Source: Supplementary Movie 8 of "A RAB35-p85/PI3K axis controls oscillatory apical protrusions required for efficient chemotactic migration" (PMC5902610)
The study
The authors lower or raise the level of RAB35 in cultured cells, mainly mouse embryonic fibroblasts (MEFs), and examine actin-rich protrusions on the cell surface and cell movement, with and without gradients of growth factors.

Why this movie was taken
It is the random migration assay, with no external guiding cue. MEFs were seeded sparsely in complete medium. Three labelled panels, side by side: left, shCtrl (control short hairpin RNA); middle, shRab35 (stable knockdown of RAB35); right, HA-RAB35 (MEFs expressing HA-tagged human RAB35 from a doxycycline-inducible vector; the methods give doxycycline from 16 h before filming). Phase contrast only; there is no fluorescent marker, so grey levels do not report any protein. One picture every 5 min for 24 h; the printed clock runs from 00:00 to 24:00 (hours:minutes). Scale bar 100 µm.

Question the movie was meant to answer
Does changing the level of RAB35 alter how cells move and extend protrusions when no cue guides them, and if so, how?

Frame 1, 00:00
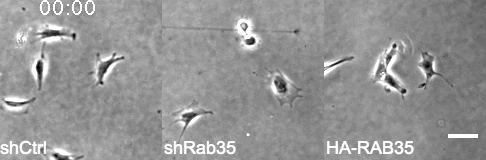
Fibroblasts crawl by pushing out actin-rich protrusions, gripping the substrate through integrin adhesions and pulling the rear forward with actomyosin. With no cue outside, a cell's direction depends on which protrusion wins and how long it lasts. RAB35 is a small GTPase that, in other work, acts in endocytic recycling and actin regulation, so its level could affect protrusion number, shape or stability, and through them speed or persistence. The three panels compare normal, lowered and raised RAB35.

The cells are already attached, and most have spread unevenly. Control fibroblasts are spindle-shaped or have a few processes, so several already have a long axis. In the knockdown, two spread cells carry several pointed processes, while a pair of rounded, phase-bright cells is probably finishing division, or else poorly attached. With HA-RAB35, induced for about 16 h if the methods apply, the isolated cell has a broad edge at one end and thin processes at the other. Its neighbours, touching each other, end in phase-dark, probably thick tips.

One frame shows shape, not motion, and with so few cells these differences cannot yet be assigned to RAB35.

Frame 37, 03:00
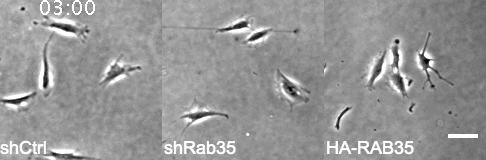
The fibroblasts keep remodelling protrusions, but most reshape and reorient more than they travel. The upper control cell withdraws its single dark-tipped process within 30 min, then sprouts competing processes at both ends and stays near its starting place. Its spindle-shaped neighbour behaves differently: the body moves away from its long, stretched tail while a small fan opens ahead, suggesting that one front now dominates and rear release lags.

In the knockdown, the rounded pair flattens into two spindles, which favours daughters respreading after division. Another cell extends one process by about 50 µm, so lowered RAB35 does not block protrusion here.

The isolated HA-RAB35 cell grows long, thin, partly branched arms around a nearly stationary body, probably because opposing adhesions hold it. The clustered cells partly separate. No consistent RAB35 effect on travel is evident yet.

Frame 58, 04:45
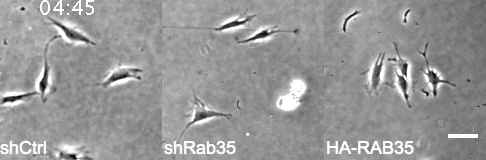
One RAB35-knockdown fibroblast stops crawling to divide. It gives up its spread shape between 03:20 and 03:35, probably as mitotic entry dismantles adhesions and tightens the actomyosin cortex. The sphere elongates by 04:10 and is deeply pinched by 04:30, indicating furrow constriction. In other cells RAB35 helps complete abscission, but whether these daughters have separated cannot be seen. The other knockdown fibroblast opens into a triangular shape by growing new processes, so lowered RAB35 still permits protrusion.

In the control panel, one cell gathers its competing processes into a broader end opposite a narrow one, a clearer polarity. The long-tailed cell has stalled, its tail still anchored near the upper cell.

The isolated HA-RAB35 cell, nearly stationary before, now shifts its body roughly 50–60 µm toward its branched arms, which shorten while an opposite arm trails. The rigid, shape-keeping dark rods sweeping past are probably debris and should not count as migrating cells.

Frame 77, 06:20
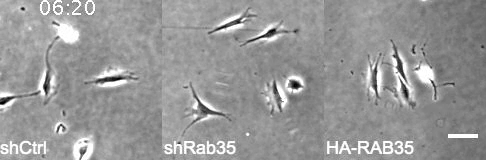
Cell division, more than travel, dominates this interval. In the knockdown, the two daughters reattach at different rates. One begins flattening by 05:15 and is a spindle by 05:50, with many short projections along one flank; the other is only now spreading a dark centre with short spikes. No bridge is visible between them, though phase contrast could miss a thin one. Lowered RAB35 therefore still allows respreading here.

The upper control cell rounds between 05:15 and 05:50, probably entering mitosis. Its neighbour's tail tip stays in place, suggesting that it grips the substrate rather than this cell. Another control cell draws its forked end into a slim spindle and lengthens its opposite, tapered end by about 40 µm, so neither end has kept control of direction.

The isolated HA-RAB35 cell first narrows, then its body rounds between 06:05 and 06:20, leaving thin arms attached. Mitotic entry is likely, but detachment is possible. Rounding in all three panels cannot be read as a RAB35 effect on migration.

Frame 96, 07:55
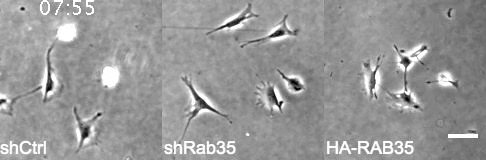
The isolated HA-RAB35 cell divides, which confirms that its rounding was mitotic entry rather than detachment. It elongates by 07:10 and forms two lobes by 07:25; by 07:40 the daughters lie about 100 µm apart with a thin strand between them, either an intercellular bridge or a trailing fibre. No link is visible at 07:55, but abscission cannot be confirmed. One daughter stretches along the line of a surviving parental arm, so leftover adhesions probably guide respreading; the other elongates and reaches a clustered neighbour. That neighbour and its partner pull apart, leaving a slender connection.

A control spindle rounds abruptly between 07:00 and 07:10, probably entering mitosis. The upper control cell, round for about two hours, takes a waisted, two-lobed shape around 06:40–07:00 but is one compact body again by 07:35. An attempted cleavage may have regressed; delayed mitosis or poor health is also possible. Another control cell spreads into several competing processes.

The slower knockdown daughter elongates behind one dominant process, while its sister keeps a flank of short projections. The older knockdown cells hardly travel, so contrasts in motility remain uncertain.

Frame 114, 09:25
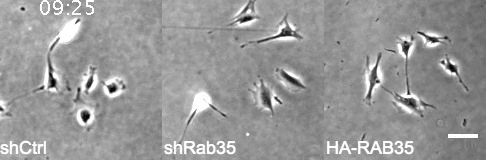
The suspected mitosis of the control spindle is confirmed: after about 1.5 h round, it shows two dark bodies by 08:40, and by 09:25 its daughters have separated and one is lengthening. The longer-rounded upper control cell instead stretches into a dark-tipped oval without visible cleavage, so failed mitosis or stress is more likely than ordinary division. The V-shaped control cell splits its arms into several short processes, then contracts into a compact body.

The triangular knockdown cell, spread through 09:10, rounds by 09:25, leaving two thin arms; mitotic entry is likely. One older knockdown cell lets go of its long rear arm, drawn in by about 09:00, and its body advances roughly 30 µm, so lowered RAB35 still allows rear release. Its younger neighbours settle, one as a smooth spindle, while the spiked one keeps short projections along one flank.

Both HA-RAB35 daughters retract, then re-polarize, one after releasing its neighbour. That neighbour crawls about 50 µm away from its partner, drawing their connection into a taut tail. Travel looks greatest here, but division and contact confound it.

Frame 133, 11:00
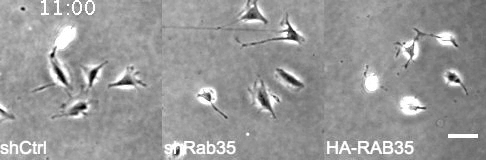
The triangular knockdown fibroblast completes mitosis: it elongates by 09:55 and two daughters are apart by 10:10. One follows a residual parental arm, and their separation roughly doubles to about 200 µm by 11:00. That fibre probably guides or pulls it, so this is post-mitotic movement rather than ordinary crawling. Its sister begins flattening with the other arm still attached. The older knockdown cell that lost its rear arm moves on by about 35 µm; the others barely travel, and one still bears short projections along a flank.

Among HA-RAB35 cells, the taut tail releases between 09:40 and 09:55 and is drawn into the body, probably as actomyosin tension overcomes its grip. The freed cell touches a daughter and sprouts competing processes instead of escaping. Two cells round up, one by 10:30 and its neighbour by 11:00; mitotic entry is likely but unconfirmed.

Both control daughters pull in a long process by 10:10 and then respread; one passes through a many-pointed shape into a triangle, shifting about 50 µm. The compacted control cell flattens and grows a side process. The long-tailed cell shortens its connections, while the upper oval remains undivided.

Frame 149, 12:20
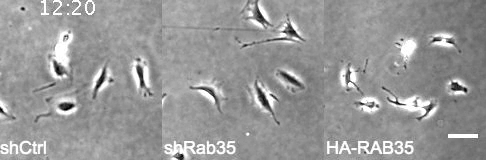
Division again drives most of the reshaping. Both rounded HA-RAB35 cells divide, confirming suspected mitosis: one forms two lobes by 11:25, and its daughters separate around 12:05, a thin strand having spanned them. The other elongates by 11:40, and what look like two still-touching daughters send dark processes outward from opposite ends by 11:55. The arms lengthen by 12:20, so raised RAB35 allows fast respreading here. A third cell, spread at 11:25, rounds by 11:40, leaving straight arms that later bead and break up, probably retraction fibres; mitotic entry is likely but unconfirmed.

The attached knockdown daughter flattens into a crescent with two tapered ends but hardly travels, and most of its older neighbours also stay put.

The two control daughters narrow into spindles, one by 11:40 and the triangular one abruptly by 12:10, probably by releasing side adhesions. The long-tailed control cell shortens toward the still-undivided oval and lies against it by about 12:00. It leaves on the substrate the thin strip that had linked it to the cell at the panel's edge, probably an adhesive remnant. With so many divisions, a RAB35 effect on crawling remains unresolved.

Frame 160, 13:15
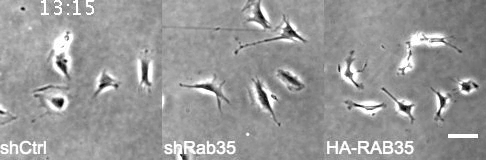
The third HA-RAB35 cell divides, confirming its rounding as mitotic entry. It stretches from 12:30, sends dark processes from both ends by 12:50, and by 13:15 a thin strand spans two separating bodies. One end has reached a neighbour, so contact will influence that daughter's direction. The earlier touching pair draws apart on a strand that disappears between 12:40 and 12:50, probably a bridge or adhesive fibre giving way. Each daughter then builds opposing processes, and one ends about 50 µm from its starting place, movement that follows division rather than established crawling. Another HA-RAB35 cell lengthens into a slim spindle without travelling far.

The knockdown crescent pushes one arm about 30 µm outward and adds processes at the other end while its body stays put, so protrusion is not the limit; opposing adhesions probably hold it.

The two control daughters now differ: the last to narrow stays a spindle, while its sister opens from a spindle into a triangle by 12:40, so that sister's polarity was brief. A lower control cell shifts about 30 µm as its tail thins.

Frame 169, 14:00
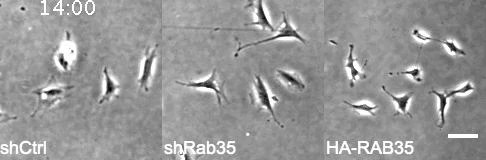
The HA-RAB35 cells remodel fastest, by pulling apart after division and by contact. The lower daughter draws in its side of the connecting strand, which thins from 13:30 and is barely visible by 14:00, so the link is probably failing, though abscission cannot be confirmed. It then re-forms processes on new sides. The two upper bodies, crowded together at first, pull about 120 µm apart, still joined by a thin process. Nearby, a compact cell rounds brightly by 13:40, then re-spreads by 14:00 as a spindle reaching its neighbour. With no division and only about 20 min spent round, this is probably a contraction or brief loss of grip, so rounding alone does not mean mitosis.

The lower control cell flattens and sends out several processes, merging with the strip its neighbour left on the substrate, so old adhesive material may help it spread. The control triangle narrows again. Knockdown cells keep their processes and positions, consistent with weak travel here, but division and contact still confound comparison.

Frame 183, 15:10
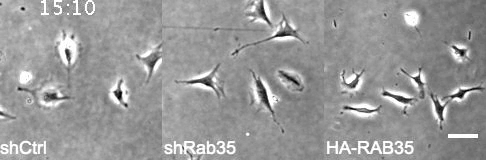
The two control cells pressed together at the top come apart. A phase-bright sphere leaves by 14:10 and moves steadily about 125 µm without processes, so this is probably a floating, unattached cell rather than crawling. It is most likely the control cell that rounded before 06:00 and never respread. The dark, attached body left behind is then the long-tailed cell that had contracted onto it. That cell grows a thin process toward its lower neighbour, which drops its upper arms and becomes bipolar. The control triangle holds its shape until about 14:45, then shifts roughly 40 µm and contracts, suggesting adhesion release.

The HA-RAB35 pair's thin link is gone by 14:10. One partner contracts, re-spreads into a spindle by 15:00 and is round again by 15:10; after so recent a division, loss of grip seems likelier than mitosis. Others lengthen into spindles or move into contact.

Knockdown cells keep their arms and positions, consistent with stable, opposing adhesions, though few cells are being compared.

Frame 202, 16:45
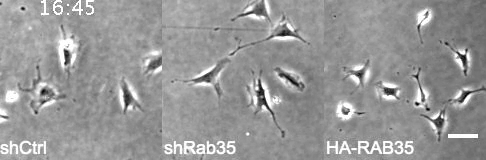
The HA-RAB35 cells turn over their protrusions and grip fastest, again with little sustained direction. The upper round cell flattens by 15:40 without dividing and keeps one long process, which supports loss of grip over mitosis. A spindle loses its neighbour's contact, trails a long fibre at 16:00, then draws it in and re-spreads compactly about 40 µm away, probably actomyosin contraction after rear release. A lower spindle shortens, becomes spherical by 16:15 and regains a process by 16:30, so this is probably another contraction.

Knockdown cells behave differently: bodies hardly move while one slowly lengthens an arm by about 35 µm until its tip reaches a neighbour's. Stable adhesions probably support this slow growth, though contact could reinforce it.

The lower control cell loses its link to the upper one and becomes many-pointed; the triangle re-spreads with little travel. The floating sphere now lingers beside the lower cell, so it may be loosely attached.

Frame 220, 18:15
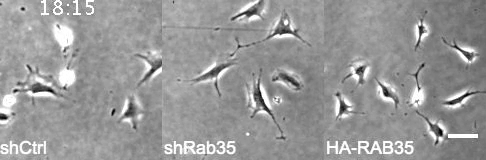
The upper control cell divides: it rounds fully between 16:45 and 17:00, elongates by 17:30 and forms two lobes by 17:45. By 18:15 the rounded daughters lie roughly 140 µm apart, with thin strands between them that could be bridge or retraction fibres. This is probably the former long-tailed cell, so its ordinary-paced division says nothing about the health of the cell that rounded early and floated off. The lower control cell replaces its long curved arm with several short processes, then flattens into a crescent. The triangle contracts abruptly by 17:30 and re-spreads about 35 µm away, probably after releasing an adhesion.

Both rounded or brightened HA-RAB35 cells flatten again without dividing, supporting repeated contraction or grip loss. A compact neighbour lengthens into a spindle, while another cell rounds by 18:05 with its forked arm still attached; mitosis or contraction is possible.

Knockdown cells mostly hold their arms and positions for another 90 min, again consistent with slow adhesion turnover, though adhesions are not visible here.

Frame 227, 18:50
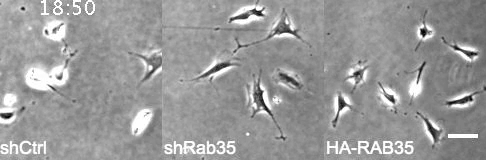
Two control fibroblasts abruptly lose their spread shape, so fast contraction is not particular to raised RAB35, and my ranking of HA-RAB35 cells as fastest to turn over grip now looks too firm. The triangle pulls in to a compact star by 18:40, then becomes a bright oval by 18:50, its body shifting roughly 50 µm. The lower cell keeps its many processes until 18:45 and is rounded five minutes later with one thin arm left, suggesting near-simultaneous adhesion release under actomyosin tension. Mitotic entry remains possible for both. The new daughters begin flattening, showing dark centres; the lower one touches the rounding cell and reaches back along the old strands, probably using leftover adhesions.

The rounded HA-RAB35 cell re-spreads from 18:20 without dividing, which favours contraction over mitosis, and merges its forked arm into a spindle. Another narrows to a compact body between thin arms.

One knockdown spindle withdraws a side arm by 18:40; most others hold their shape and place.

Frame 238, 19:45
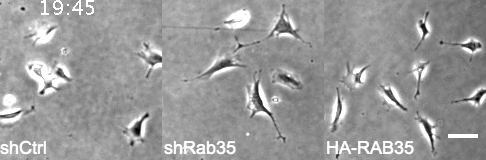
Mitosis explains one of the two abrupt control contractions, so my grip-loss reading was wrong for that cell. The lower control cell tightens into a sphere by 19:10, elongates from 19:20, and by 19:45 forms two bodies joined by thin strands, the lower one already many-pointed. The former triangle, by contrast, flattens between 19:10 and 19:20 without dividing and regrows short processes, so contraction or transient detachment fits it better. Of the earlier daughters, the lower becomes a short spindle and the upper sends processes from opposite ends. The strand between them breaks into a small remnant, consistent with a severed bridge or abandoned adhesive fibre.

The bright HA-RAB35 cell re-spreads into a spindle without dividing. Another shifts its body about 50 µm away from a thin trailing tail, probably real polarized crawling.

One knockdown spindle brightens and loses its arms after 19:20; mitotic entry or contraction is possible. The rest barely travel.

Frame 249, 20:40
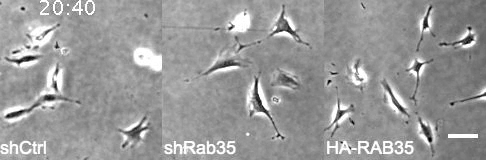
Control daughters go from separation to polarized shapes within an hour. The upper one flattens by 19:55 while a neck still joins it to its sister. The neck is gone by 20:10, probably through bridge or fibre failure, and the cell turns from a compact body with short, dark-tipped processes into a spindle about 125 µm long. Its sister exchanges many points for two opposing arms, one meeting a neighbour by 20:30, so contact may stabilize that axis. The control cell at the panel's edge rounds within ten minutes, elongates at about 20:30 and is two-lobed by 20:40, probably dividing.

The brightened knockdown cell stays compact with a short process and does not divide. Knockdown bodies stay put, but one cell broadens a thin edge and another flattens, so protrusion continues without travel.

HA-RAB35 cells mostly reshape: a spindle sprouts several arms, and another cell curls into a bright crescent. One body leaves view while its tail tip stays fixed, suggesting polarized crawling with delayed rear release.

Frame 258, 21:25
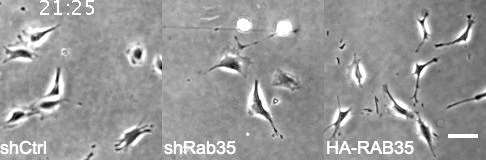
Two RAB35-knockdown fibroblasts now round up, so this panel is not as static as it looked. The triangular cell keeps its spread shape until 21:00 but is a bright sphere by 21:10. Its branched arm stays anchored, as expected when the cortex tightens and leaves retraction fibres attached. The already compact neighbour becomes smoothly spherical by 21:20. Mitotic entry is likely for both, but detachment remains possible. A third knockdown cell draws in its tail and gathers its body behind a thin, broad edge, shifting only about 20 µm; this may be weak front-rear polarity.

The dividing control cell completes its separation: a strand spans the lobes until 20:55, is no longer seen by 21:00, and the daughter in view then flattens. Another control spindle shortens abruptly by 21:10, probably after losing its grip at one end.

The HA-RAB35 crescent opens into a long two-armed shape. The body that had left view returns beside its tail, so my reading of sustained polarized crawling there was too strong.

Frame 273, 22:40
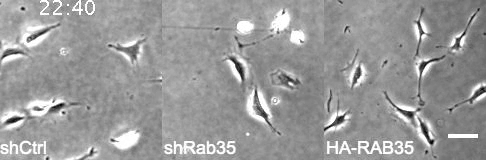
One RAB35-knockdown fibroblast completes mitosis, confirming mitotic entry for one of the two suspected cells. It elongates by 21:50 and forms two separate bodies by 22:15. One daughter is regrowing dark projections by 22:40 while the parental arm stays anchored, so lowered RAB35 still permits division and early respreading. Its rounded neighbour has not divided after more than 75 min, so arrest, slow mitosis or poor attachment remains possible. Another knockdown cell draws in its long side process, the last of it by 22:20, and narrows, shifting only about 20–30 µm, probably after adhesion release.

The recent control daughter in view builds three opposing arms within about 30 min, which probably limits its travel. A many-pointed control cell rounds between 21:50 and 21:55, then elongates by 22:30 without a clear furrow; mitosis or contraction could explain this. A different control spindle, which stood upright on its neighbour, loses its free arm by 21:55 and curls against that cell.

One HA-RAB35 spindle rounds at 21:40 and re-spreads by 22:30 without dividing, again favouring contraction. Most others reshape in place, leaving a RAB35 effect on travel unresolved.

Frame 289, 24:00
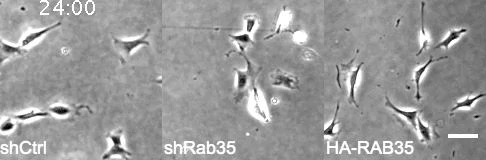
The rounded RAB35-knockdown neighbour divides, so slow mitosis explains its delay better than the arrest or poor attachment I suggested. It enlarges by 23:05, shows a dark, flattening centre by 23:20 and becomes two adjoining spread bodies by 23:35, about two hours after rounding. Of the earlier daughters, one remains spherical and the other keeps only a short stub of the parental arm, which has probably lost its far anchorage. Another knockdown cell extends a long process toward the new pair, while the large spindle withdraws its lower tail and brightens.

The elongated control cell becomes a sphere, then re-spreads from about 23:20 into a many-armed shape of two dark parts joined at a narrow waist; late division or contraction remains possible. A neighbouring control cell forks its thin process while its body becomes a compact oval, so probing does not become travel.

Several HA-RAB35 cells withdraw long arms but shift only modestly. Repeated division and contact, with few cells, leave RAB35's effect on migration undecided without tracking many cells.

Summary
Fibroblasts crawl when one actin-driven front outlasts its rivals and actomyosin frees the rear. Without a guiding cue, most cells here kept several competing processes, so they reshaped and reoriented more than they travelled. Bursts of displacement mostly followed loss of a tail or side arm, such as the HA-RAB35 tail drawn in at 09:40–09:55, or division.

Mitosis repeatedly reset polarity in all three panels. Cells rounded, often leaving arms attached, then split and respread: knockdown near 04:30, 10:10, 22:15 and 23:35; HA-RAB35 near 07:25, 11:25 and 13:15; control by 08:40, 17:45 and 19:45. Some daughters lengthened along surviving parental arms, probably using leftover adhesions. Other cells rounded and respread without dividing, probably through contraction or brief loss of grip. One control cell rounded before 06:00, never respread and probably floated off at 14:10.

Most knockdown cells held their bodies and long arms for hours while still extending processes, until roundings after 21:00 broke that calm. One was an exception, drawing in its rear arm by 09:00 and moving on. Control and HA-RAB35 cells repositioned more often, with little sustained direction.

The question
The movie answers only partly. Neither lowered nor raised RAB35 abolishes protrusion, respreading or division. Lowered RAB35 is associated here with steadier cells: over 30 min, cell outlines overlap their earlier position by 0.84 on average in the knockdown, against 0.73 in control and 0.70 with HA-RAB35 (1 would be no change). Raised RAB35 is therefore close to control, with no clear effect on speed or persistence. Overlap mixes reshaping, division and travel, so it is not a migration speed. The knockdown difference is suggestive, not established: each panel is one field of few, related cells, starting shapes differ, and division and contact cause much of the movement. Tracking many non-dividing, isolated cells is needed.

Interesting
1. One knockdown arm kept the same branch point from late morning of the recording (about 11:00) to after 22:00, even through its cell's rounding. RAB35 might speed adhesion turnover: in rat kidney cells, active Rab35 concentrates integrin α5 on retraction fibres, and dominant-negative Rab35 increases fibre formation (PMC10397319). Confidence is low, because a control tail also stayed anchored for about six hours, from 04:45. Paxillin imaging, integrin recycling assays and rescue with shRNA-resistant RAB35 could test this.

2. Parental arms may give daughters a spatial memory, as in the knockdown division at 10:10, after which one daughter followed an arm. In other cells, daughters respread along retraction fibres into the mother's footprint (PMC7614879). Guidance is moderately likely here, though passive pulling or chance remains possible. Labelling membrane and integrins, cutting fibres by laser before respreading, and comparing daughter directions would separate these.

3. Some fibroblasts round without dividing: HA-RAB35 cells at 13:40–14:00 and 21:40–22:30, and the former control triangle near 18:50. Elsewhere, interphase cells that partly lose adhesion round much as mitotic cells do and also leave retraction fibres (PMC10165398), so rounding alone does not report mitosis. The cause here and any RAB35 link are unsure. A chromatin marker with myosin and adhesion reporters, plus mild ROCK inhibition, could distinguish contraction from weak attachment.

